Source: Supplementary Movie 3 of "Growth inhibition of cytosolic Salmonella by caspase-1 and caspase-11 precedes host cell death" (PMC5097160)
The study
The authors infect mouse cells with Salmonella Typhimurium and use single-cell analysis and time-lapse microscopy to test what the inflammatory proteases caspase-1 and caspase-11 do to bacteria in the host cytosol and to the host cells.

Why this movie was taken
It shows immortalised bone-marrow-derived mouse macrophages lacking caspase-11 (Casp11-/-), infected with a Salmonella mutant lacking SifA, a bacterial effector that helps keep the bacteria-containing vacuole intact. It is one of a set comparing host genotypes and bacterial strains. Green: GFP-expressing bacteria. Red: propidium iodide in the medium, a dye that intact plasma membranes keep out and that labels cells whose membrane is damaged. Grey: transmitted-light image of the cells. Single panel, confocal microscope, 40x objective, one frame every 15 min, with a printed clock running from 2 h to 12 h after bacterial uptake. Gentamicin is in the medium. No scale bar is shown.

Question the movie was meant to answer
In individual macrophages without caspase-11, how do the bacterial load and the host cell's membrane integrity change over time, and how do the two relate?

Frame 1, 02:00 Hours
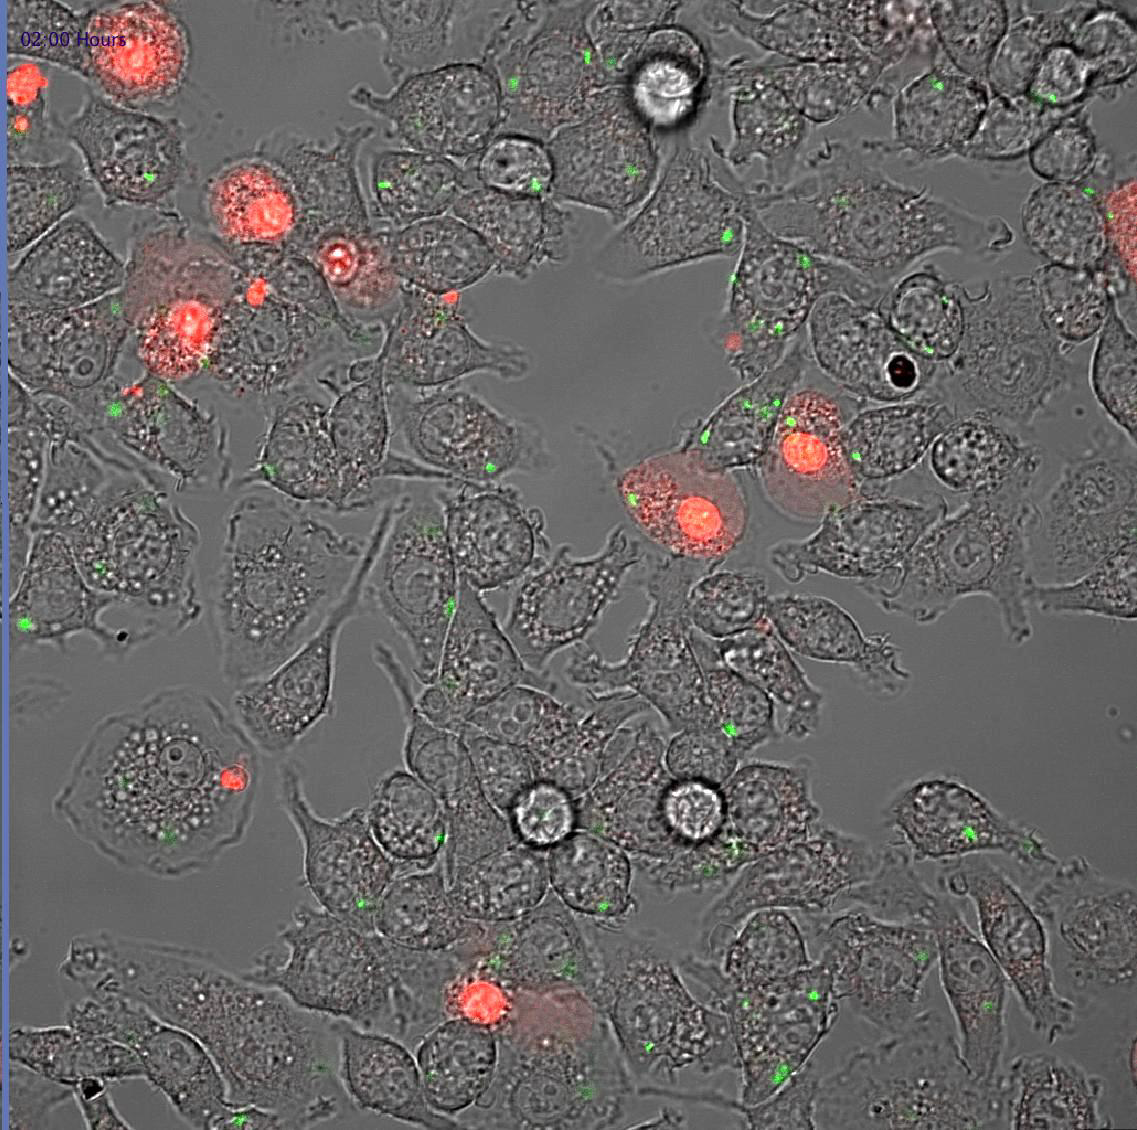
These mouse macrophages have taken up GFP-expressing Salmonella lacking SifA. Wild-type bacteria normally use SifA to keep their vacuole intact as it matures; in other work, sifA mutants often break out into the cytosol. There, caspase-11 would detect bacterial LPS and cleave gasdermin D, whose pores permeabilise the plasma membrane (pyroptosis). These cells lack that sensor but should retain caspase-1, which can be activated through NAIP–NLRC4 by flagellin or secretion-system proteins. The experiment therefore asks whether the remaining defences restrict the bacteria, or whether bacteria multiply, and whether the host membrane fails before or after that growth. Gentamicin limits extracellular growth, so a rising GFP signal should mainly report intracellular replication.

At 2 h the infection is light and most hosts are intact: the macrophages are spread, with ruffled edges and granular cytoplasm, they exclude propidium iodide, and many carry only one or a few bacterial spots. GFP cannot show whether these bacteria are vacuolar or cytosolic. A minority of cells have already lost membrane integrity, with propidium iodide concentrated in the nucleus and fainter across the cell body. Some contain few or no visible bacteria, so heavy bacterial load is not needed for this early damage. Early caspase-1 activation is a plausible cause, but death before filming or from handling could look the same.

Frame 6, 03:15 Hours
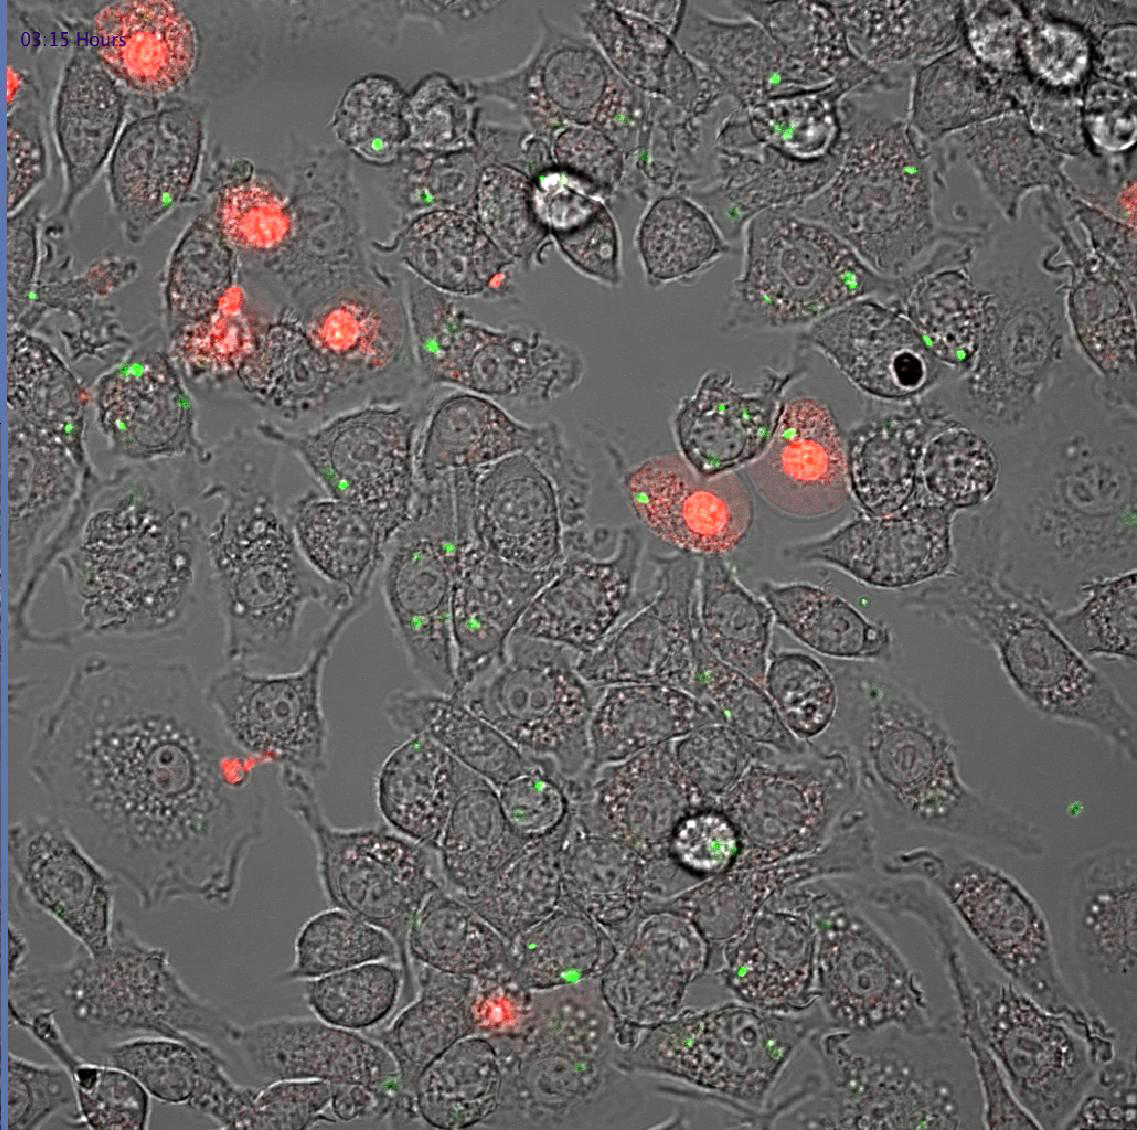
Over these 75 minutes the infected macrophages mostly hold steady: they crawl, change shape, divide and keep excluding propidium iodide, and I see no clear new case of membrane failure. A large rounded macrophage above the central corpses becomes two cells side by side by 02:30, consistent with cytokinesis, so the host population is growing even under infection. Bacterial load barely rises. Most hosts still carry a few GFP spots, and the slightly larger clusters in some cells could be bacteria gathering or shifting in focus as easily as early replication. A macrophage pressed against two corpses carries several bacteria yet stays propidium iodide-negative, so carrying bacteria does not by itself trigger rapid lysis here.

The permeable cells are corpses, not a growing wave of death. The central pair stay put while neighbours move, and their GFP spots persist without expanding. Those bacteria are retained, but gentamicin can probably enter through the damaged membrane, and GFP does not prove viability. Elsewhere, live macrophages crowd against the dead cells, whose stained bodies shrink or fade, and a stained fragment is drawn out toward a neighbour. This suggests handling of remains, possibly engulfment.

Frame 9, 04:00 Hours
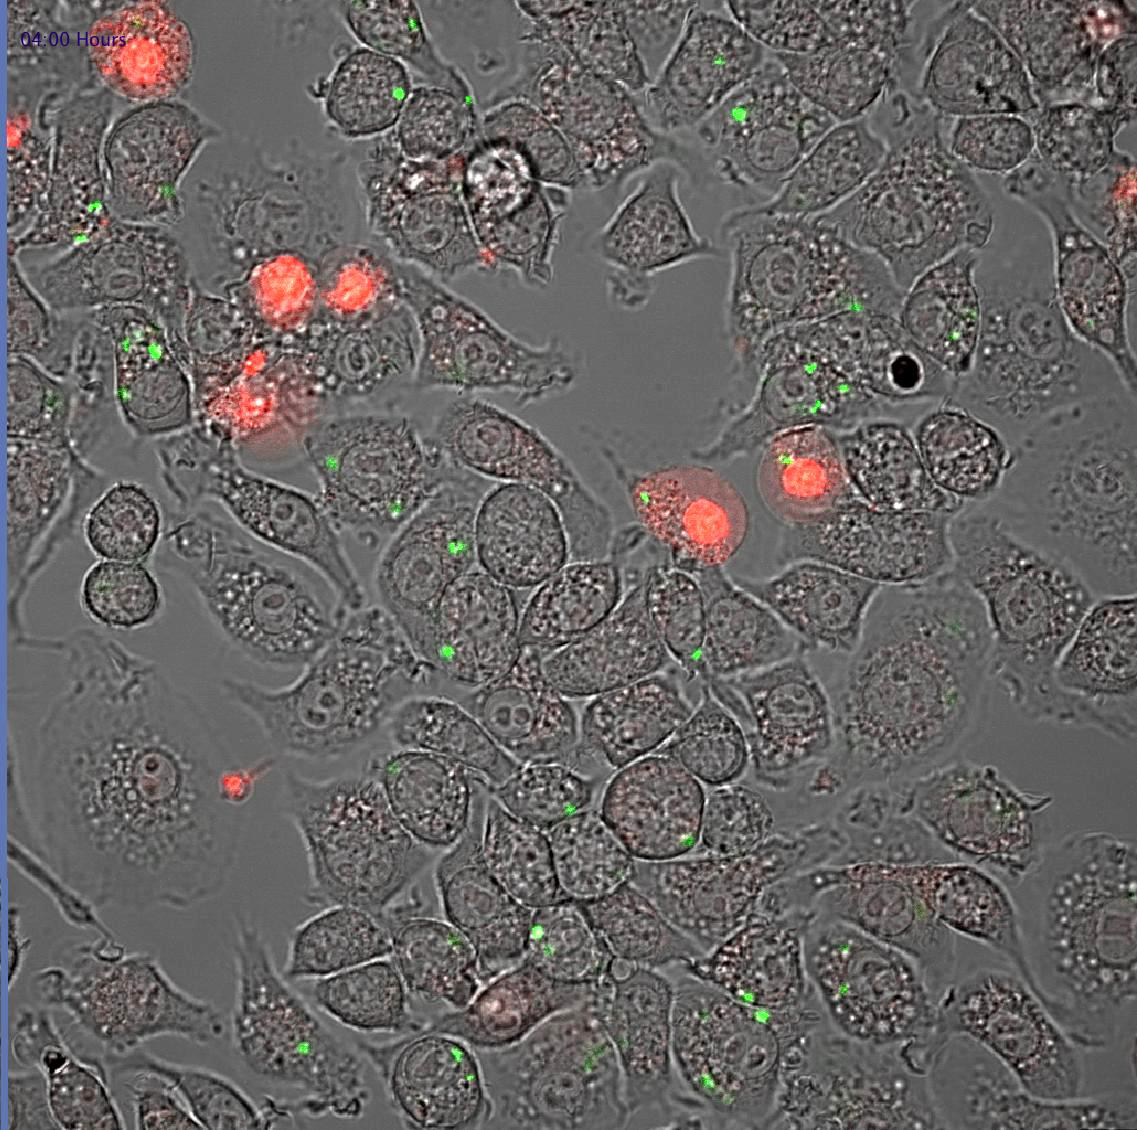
The macrophage population is still in a quiet phase, moving and even proliferating while the bacteria fail to expand visibly. One granular macrophage rounds up and, within about 15 minutes, becomes two rounded cells joined side by side, consistent with cytokinesis. It carried at most faint GFP; in an infected host, division would share bacteria between daughters and lower the load per cell without killing any. Most hosts still hold a few spots. The heavily loaded macrophage beside the central corpses crawls away from one of them, still excluding propidium iodide.

I see no convincing new nuclear staining: a few faintly stained patches could be early leakage, remains or focus. Neighbours draw two older corpses together as they compact, while another loses most of its bright signal, perhaps through dye loss, degradation or uptake. The stained fragment I thought might be engulfed is instead left behind as its neighbour retracts, so that contact did not end in uptake.

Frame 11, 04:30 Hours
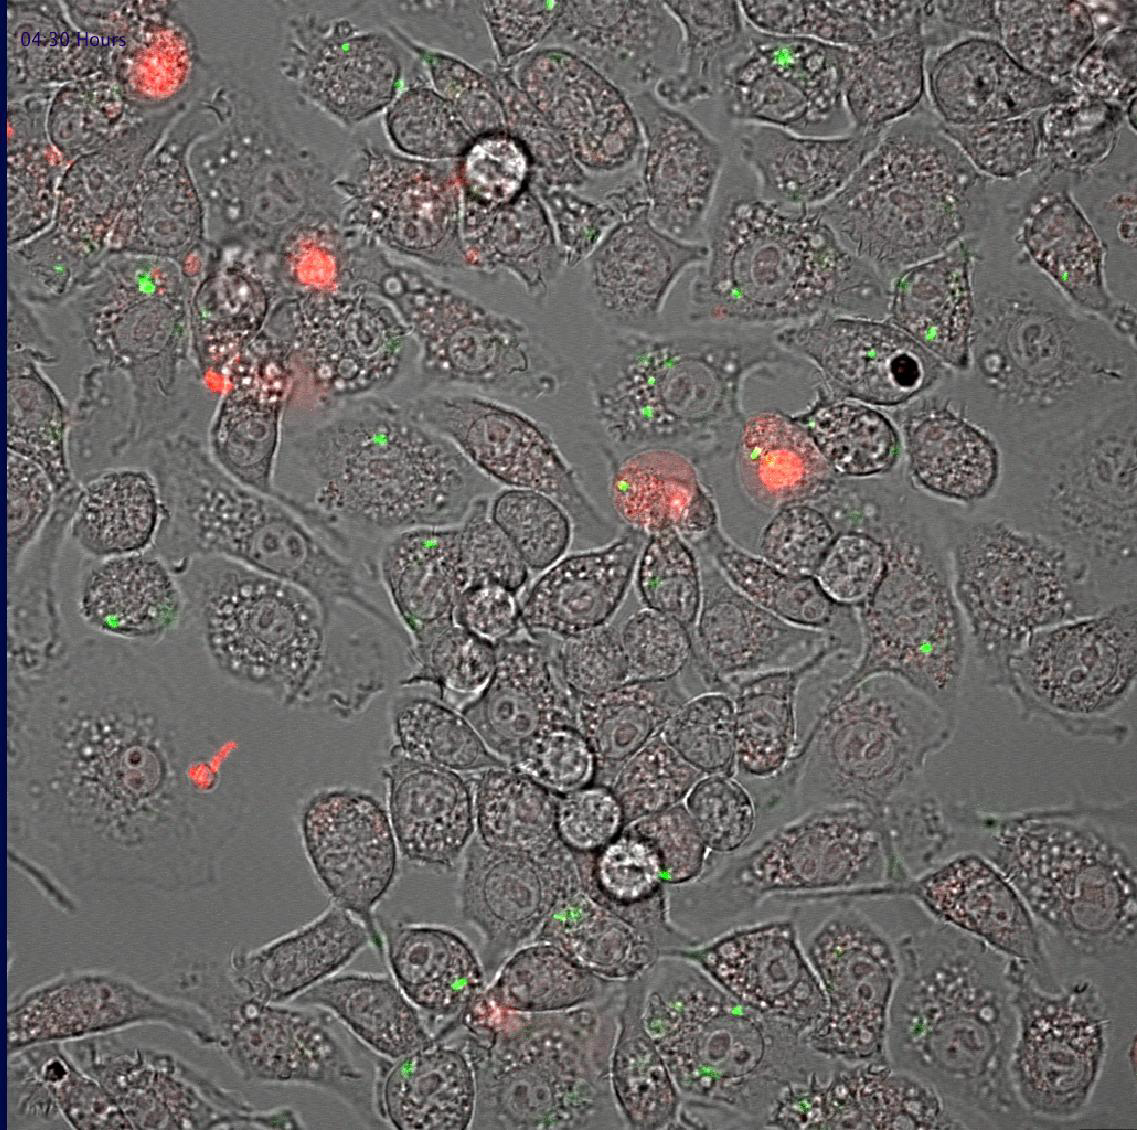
The infected macrophages still keep their membranes intact and hold bacterial load roughly steady; the main activity is division, movement and contact with corpses. A large oval macrophage in the central cluster is replaced within 15 minutes by two smaller cells side by side, probably another division. Several clustered macrophages then become round and refractile while excluding propidium iodide, so rounding here is not lysis; mitosis or loosened adhesion could explain it. Of the earlier daughter pair, the lower now shows clear GFP spots and the upper none, suggesting unequal inheritance, though focus could hide bacteria.

The multiply infected macrophage crawls farther from the corpses, its bacteria scattered beside the nucleus without obvious expansion.

In the last 15 minutes, one central corpse loses its compact nuclear propidium iodide signal beside a contacting neighbour but keeps its GFP spot, while an older corpse disappears from view as a refractile cell occupies its place. Other corpses have already dimmed and brightened between frames, so displacement out of the focal plane by these neighbours is the simplest reading; engulfment is not excluded. The faint staining near the lower cluster now looks like remains rather than early leakage.

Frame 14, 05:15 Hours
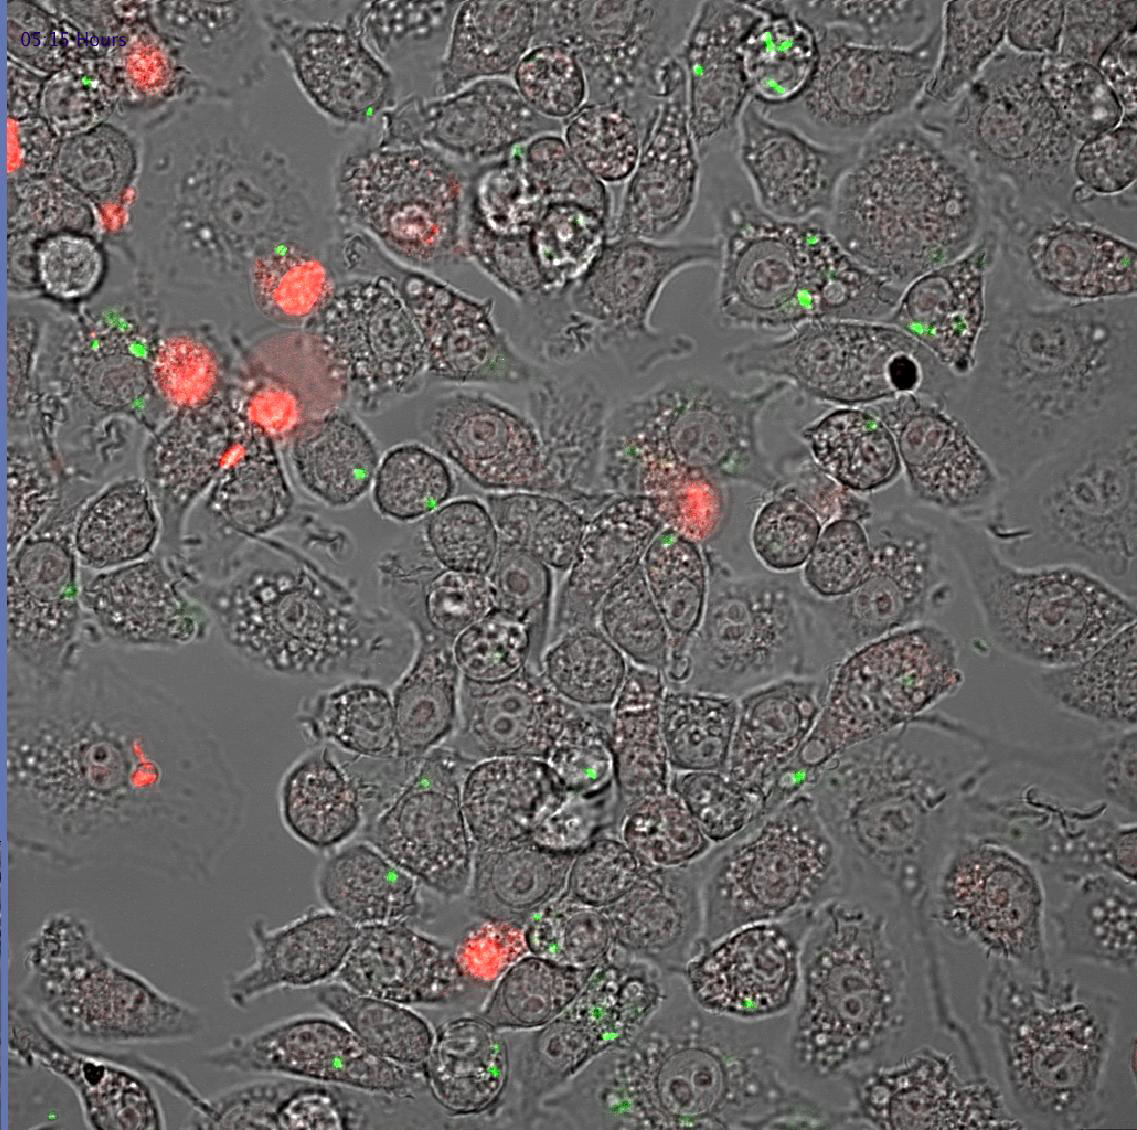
The infected macrophages are still dividing and moving without a clear wave of lysis. One infected macrophage beside the left-hand corpses rounds up by 05:00 and is replaced by two adjacent cells, each with a GFP spot. This is probably a division that shares bacteria between daughters. Several other rounded cells spread again or become pairs without taking up propidium iodide, supporting mitosis or transient detachment over membrane failure.

Bacterial load rises convincingly in few hosts, if any. A macrophage near the upper edge rounds with larger GFP patches, which could be early replication or bacteria gathered by rounding; it excludes propidium iodide. Another keeps several spots and an intact membrane while touching a corpse.

Propidium iodide appears in more bodies on the left, but these dim and brighten between frames, so older corpses returning to focus are a better explanation than new deaths. The left central corpse likewise regains compact staining, so its nucleus was probably displaced rather than broken down. Its partner fades among neighbours, consistent with clearance or with being pushed out of focus; engulfment is not visible.

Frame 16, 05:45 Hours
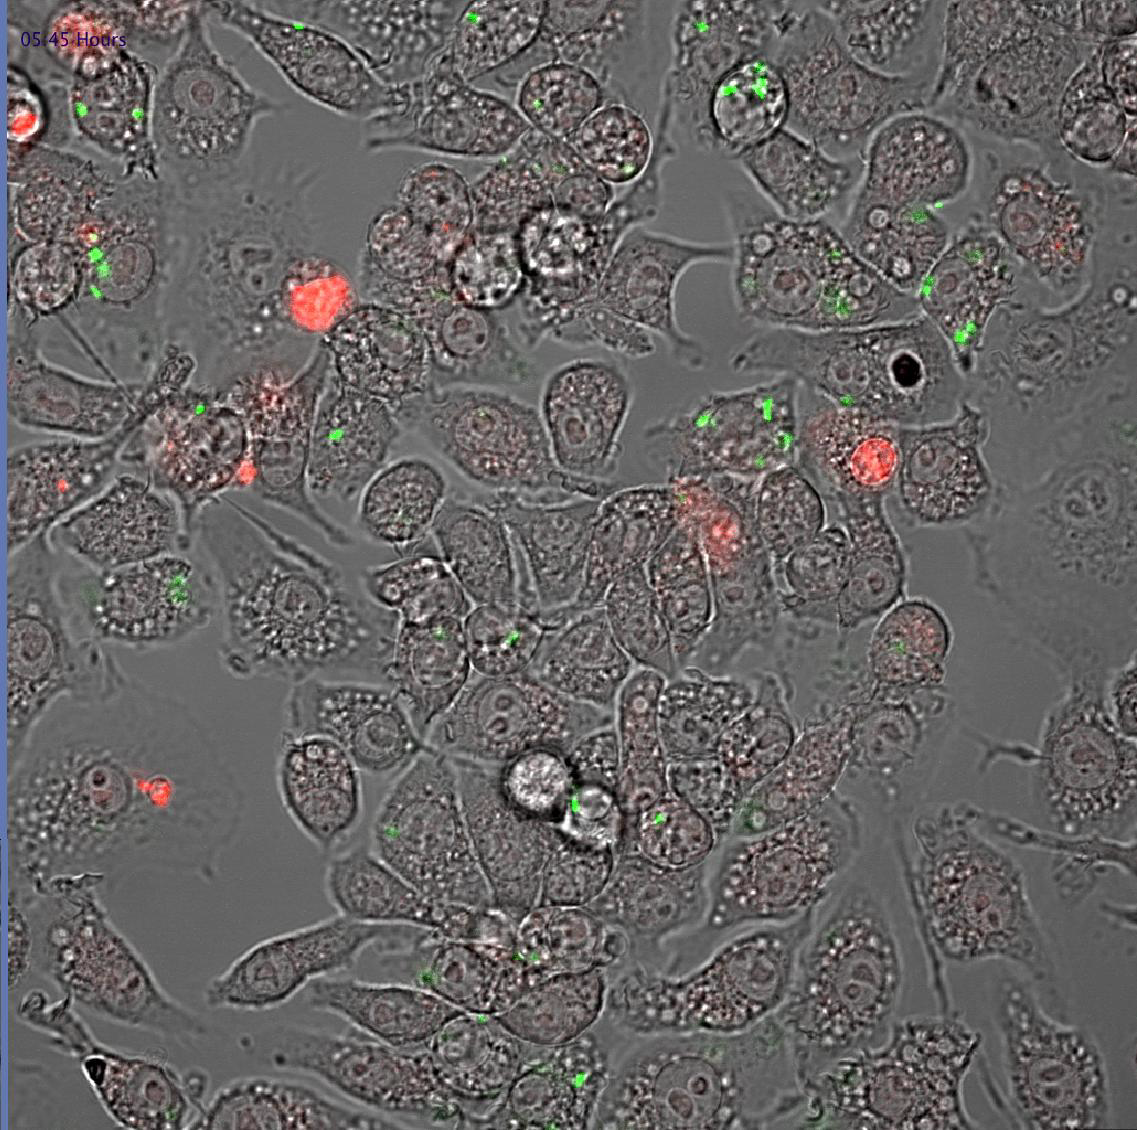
One lightly infected macrophage loses its membrane barrier, the first lysis here with the living cell visible beforehand. Right of the central corpses, a rounded, vacuole-rich macrophage with a GFP spot excludes propidium iodide through 05:30. By 05:45 the same vacuolated body has a sharply stained, whole nucleus and faint dye in its cytoplasm. The old corpse's faint remnant was a separate body beside it at 05:30, so a corpse returning to focus is unlikely. Permeabilisation within 15 minutes at low bacterial load fits pyroptosis, and without caspase-11 caspase-1 is a candidate, although nothing here reports its activity.

The corpses at the left drop from view: the ballooned one by 05:30 and its neighbour by 05:45, leaving living-looking macrophages with granular propidium iodide signal over their bodies. This could be engulfment, but the lower corpse vanishes and the left central one blurs at the same time, so a shared change of focus, with corpses lying above living cells, is at least as likely. Falling numbers of stained bodies cannot be read as falling death.

The adjacent macrophage shows larger GFP patches, possibly early replication, while the heavily loaded rounded cell near the upper edge remains dye-negative. Load and lysis still do not match.

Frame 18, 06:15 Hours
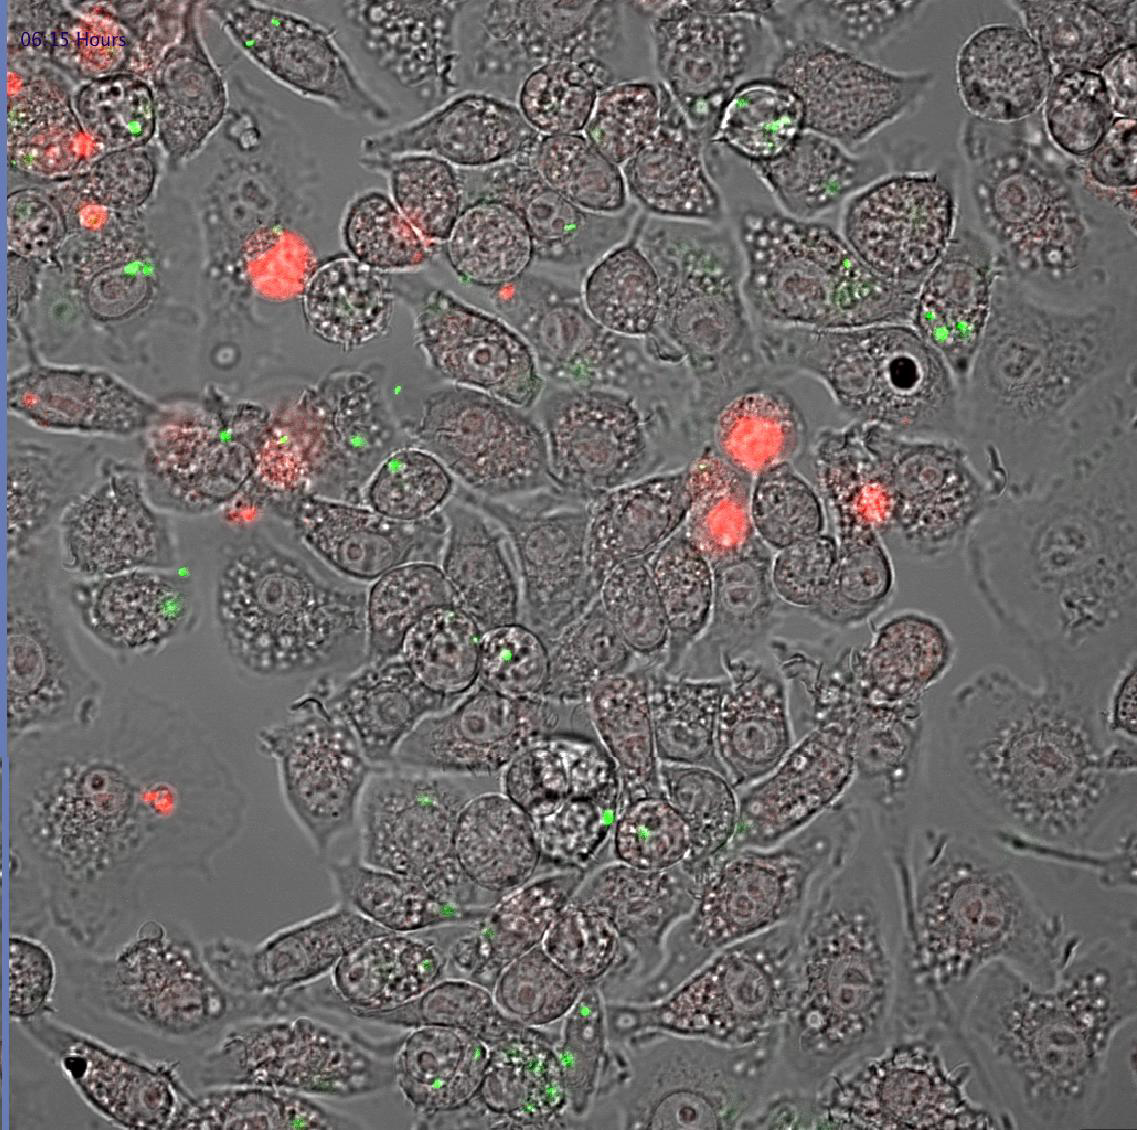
The macrophage that became permeable at 05:45 is now being reduced to a remnant. Its nucleus is still round and bright at 06:00, but by 06:15 it is irregular and covers less than half its earlier area, pressed into a granular neighbour. This suggests rapid compaction and perhaps the start of clearance, although engulfment itself is not resolved.

A second dye-filled body stands out near the central corpses, bright at 06:00 and a swollen, stained cell by 06:15. An old corpse's remnant lay close by, and the left central corpse brightens at the same time, so an older corpse entering focus is more likely than a new death. The GFP-rich macrophage there is not clearly the victim: at 06:00 its bacterial cluster lies beside a dye-free nucleus next to the stained body. By 06:15 only dim GFP remains nearby, so its fate is unclear. In the upper-left group, dye spreads over bodies containing GFP, from new leakage or ingested remains.

Elsewhere, macrophages round and respread without admitting dye. A lower-edge macrophage now shows several scattered GFP spots with an intact membrane, a candidate for early replication, although focus varies. The rounded host near the upper edge remains intact and shows no further GFP increase.

